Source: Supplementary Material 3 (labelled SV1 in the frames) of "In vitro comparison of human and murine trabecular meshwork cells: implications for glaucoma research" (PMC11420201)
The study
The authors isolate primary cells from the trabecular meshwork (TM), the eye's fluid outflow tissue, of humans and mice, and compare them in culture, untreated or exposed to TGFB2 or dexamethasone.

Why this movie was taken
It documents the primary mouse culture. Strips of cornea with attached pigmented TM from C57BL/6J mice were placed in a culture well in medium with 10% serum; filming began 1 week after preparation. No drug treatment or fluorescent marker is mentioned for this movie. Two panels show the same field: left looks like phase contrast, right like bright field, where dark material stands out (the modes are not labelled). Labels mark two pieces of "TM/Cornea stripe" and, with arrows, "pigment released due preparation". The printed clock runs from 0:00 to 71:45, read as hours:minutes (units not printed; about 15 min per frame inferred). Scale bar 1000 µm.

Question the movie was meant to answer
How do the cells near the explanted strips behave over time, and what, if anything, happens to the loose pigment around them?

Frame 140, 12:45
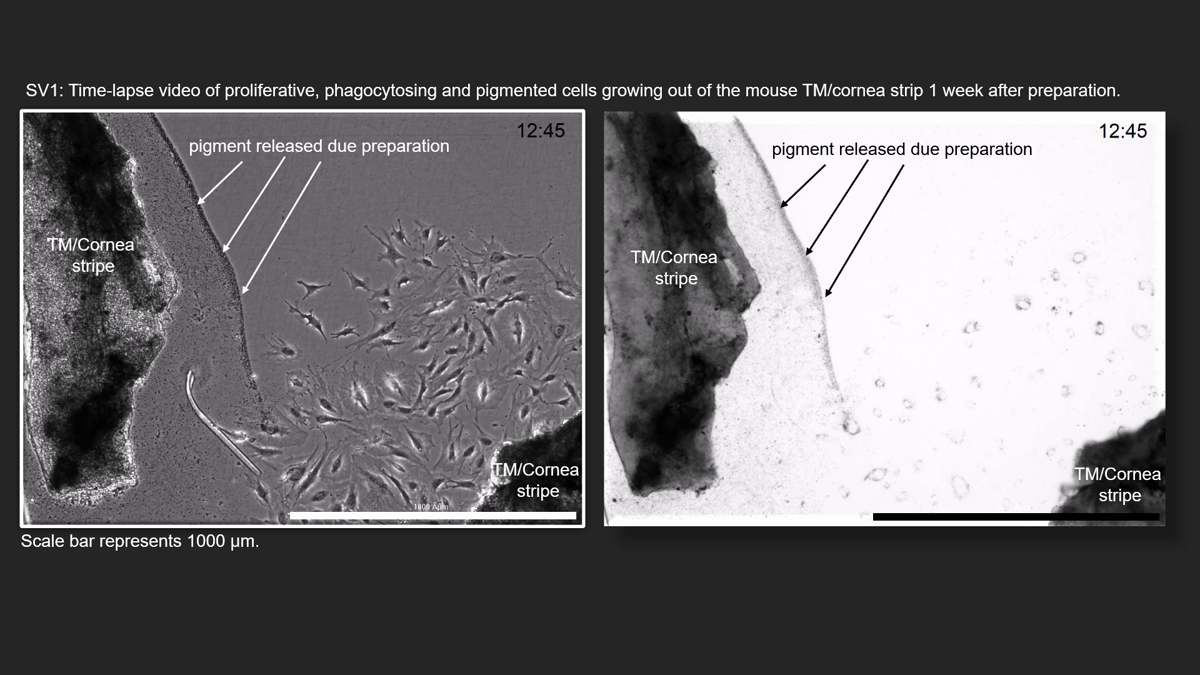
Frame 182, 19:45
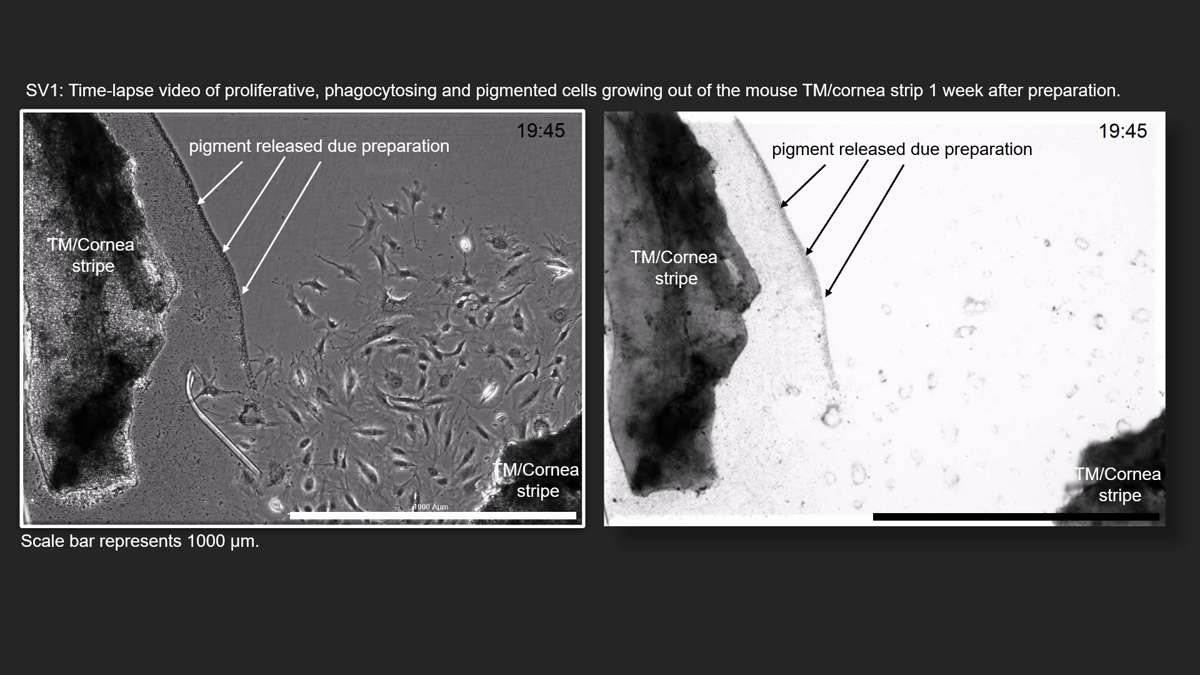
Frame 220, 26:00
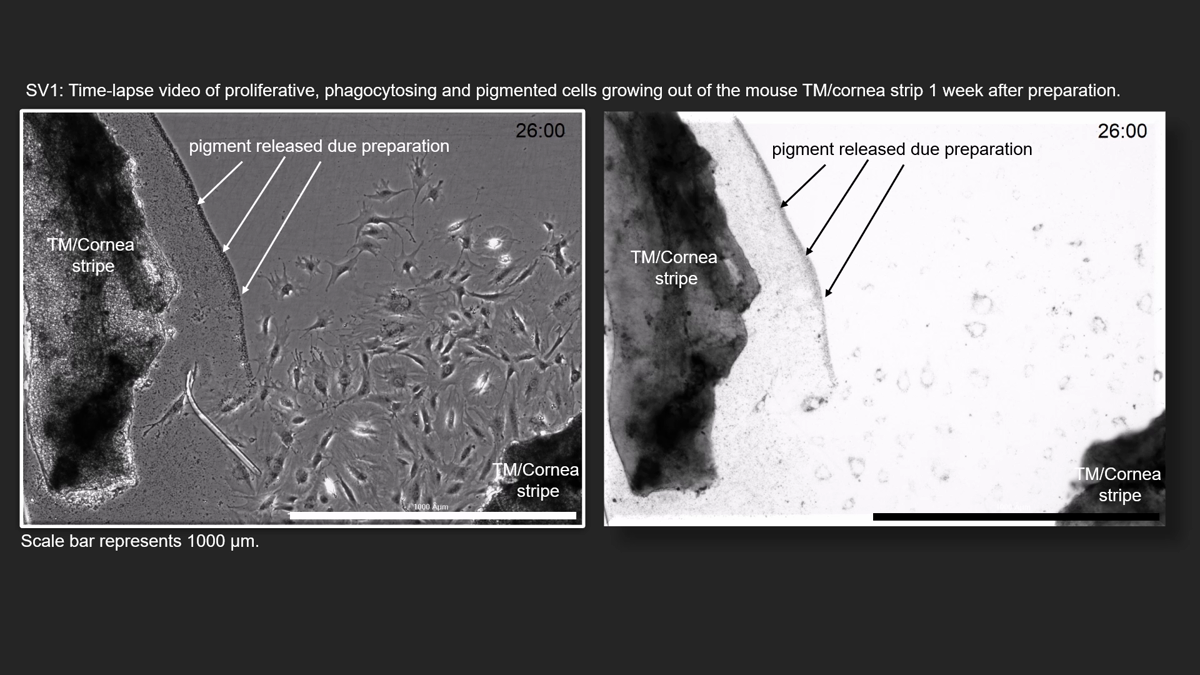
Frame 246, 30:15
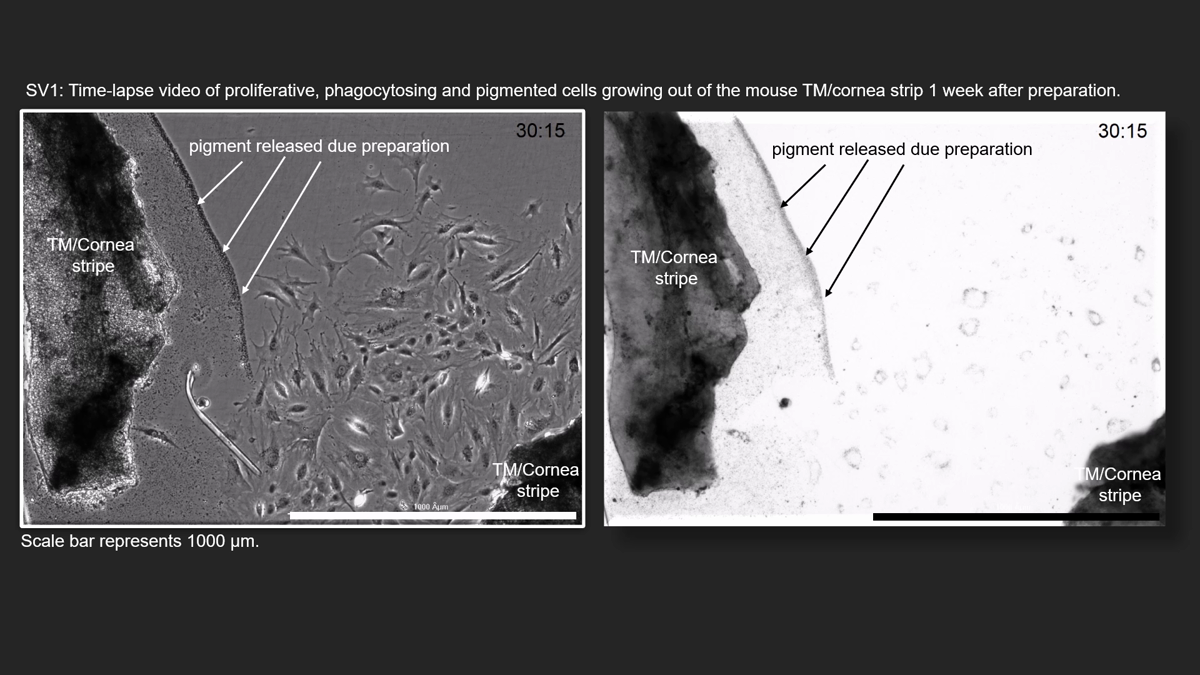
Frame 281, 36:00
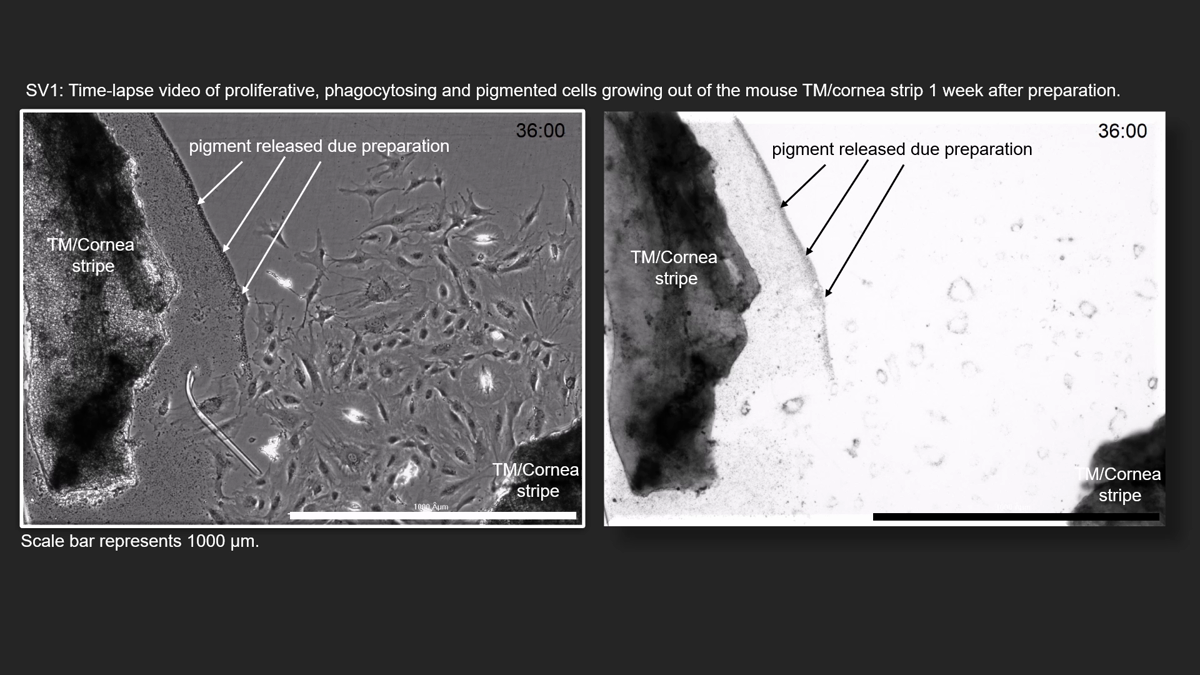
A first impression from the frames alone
A heavily ringed 'sedentary' cell moves, stops for about a day, then travels persistently toward the remaining pigment. Seen: the ring shifts roughly 130 µm from 0:00 to 8:30. It then stays within about 70 µm until about 41:15, and by 71:45 has moved roughly 300-350 µm toward the carpet's surviving wedge (about 10 µm per hour). Its ringed neighbour moves far less over the same late period and a fixed speck stays put, so field drift is unlikely. This qualifies the notes' statement that large pigmented cells stay put. Inference: the late run starts as the lower carpet opens up, so release from crowding, traction from neighbours or attraction to pigment could each drive it. Identity was followed on spaced frames, so a swap between similar cells is possible.

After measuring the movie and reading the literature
A pigment-loaded cell pauses, then crawls again
In a mouse eye-drain tissue culture, one large cell ringed with pigment moved early, lingered for more than a day, and then crawled about 0.27 mm nearly straight over the last day; pausing and then moving is common in this culture, and nothing shows that pigment drew the cell.

This is one cell in one movie, and the test that would show attraction to pigment, a carpet of inert beads or none, was not filmed.

The first reader saw a heavily pigmented cell travel, rest, then travel toward the remaining pigment, and feared that two cells had been confused. The cell is real and is one cell: its ring can be followed without a break through the critical hours. A speck fixed to the dish stays put, so the stage did not move.

In the first 9 hours the cell moved 127 µm. From about 9 to 41 hours it stayed within 72 µm. From about 48.5 hours it went 274 µm, nearly straight, at 12 µm/h. From 41 to 48.5 hours it moved only as fast as others; a fit puts the break near 52 hours, later than the reader thought.

How special is this? Over the whole late run none of 17 separate pigmented tracks was faster. With unpigmented cells included, 2 of 91 and 2 of 90 tracks were faster in its two halves, and among close neighbours 0 of 20 and 1 of 13. The lead is not constant: in one 24-frame stretch (k245-268) 13 of 101 cells, including 4 of 17 neighbours, were faster. Automatic tracks lose fast cells, so these ranks flatter the target. Pausing and then running is common: 15 of 32 pigmented tracks with a slow spell did it, allowing for linking errors. Another dark ringed cell travelled about 436 µm during the movie, and the 'sedentary' neighbour rounded up and jumped about 120 µm near 14 hours. Large pigmented cells are not generally fixed in place here.

The cells around it drift the same way, up and left, as the outgrowth fills the dish. The cell shares that direction but mostly outpaces it. A ridged front appears to extend left before the run; then the back of the ring pulls in, a granule is left behind and speed peaks. That looks like ordinary crawling with tail release. The sequence is seen in one cell; the cause is untested.

Attraction to pigment is weakly supported. The cell heads for the carpet tip, but it set out about 400 µm away, had earlier moved away from the carpet, and rested over a day at similar distance. Free space lies the same way.

The paper's Results and Discussion report no tracking. The nearest paper opened, the group's isolation method, reports pigmented outgrowth and pigment uptake; another reports that pigment lowers average migration. What is left as new is one measured path.

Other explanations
1. Identity swap: excluded by full-rate viewing. <3%.

2. Stage drift: excluded by the fixed speck. <1%.

3. Carried by collective flow alone: direction fits, speed does not: 0 of 20 neighbours as fast in k198-245, 1 of 13 in k245-292. Against my reading: 4 of 17 neighbours were faster in k245-268, so local flow could explain that stretch. About 7% as sole cause.

4. Attraction to pigment: needs a bead or no-carpet control; cannot be run. For: the run points at the carpet tip, distance 414 to 173 µm. Against: it began about 400 µm away, had moved away early (370 to 452 µm), lingered more than a day at similar distance, and free space lies the same way. About 7%.

5. Release from crowding or pull by neighbours as the carpet opens: needs local density or force measurement; not done. Bright rounded cells and bare substrate near the tip at about k228 come after the start. About 8% as main cause.

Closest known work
Nearest opened: PMC10734917 (passages), same group's isolation method. Its S1 Video caption nearly matches this movie and may be the same or a sister film (not checked). It reports outgrowth of pigmented cells, pigment uptake, division at patch edges and pigment loss. Left as new: only a measured path of one pigmented cell.

PMC7521183 (passages): pigment-treated TM cells migrate less into a wound (12 h: 19.1 vs 41.5 cells). Population average; one crawling pigmented cell does not contradict it.

PMC6667097 (passages): human TM cells migrate off explants; no individual cells followed in what I read.

PMC3700899 (opened): no match for migration, motility or wound.

PMC5915754, PMC5882895 (abstracts only): pigment and TM phagocytosis. PMC3523968 (abstract only): front protrusion then tail detachment, the generic mechanism.

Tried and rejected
- Correlation template tracker lagged after about k210; replaced.
- Peak detection gave no peaks or plateau artefacts.
- First population table included scale-bar and arrow objects; redone.
- Phase displacement map kept only as weak support: tested only to whole pixels, can be biased to zero by static texture.
- 'The dwell is unusual': rejected; the 22 other tracks had median 3.5 µm/h over k36-168, 13 faster than the target.
- 'Pause then run is unusual': rejected, 15 of 32.
- 'Fastest of all cells': rejected; a few phase tracks are faster, and 13 of 101 in k245-268.
- Attraction to pigment: not rejected, not supported.

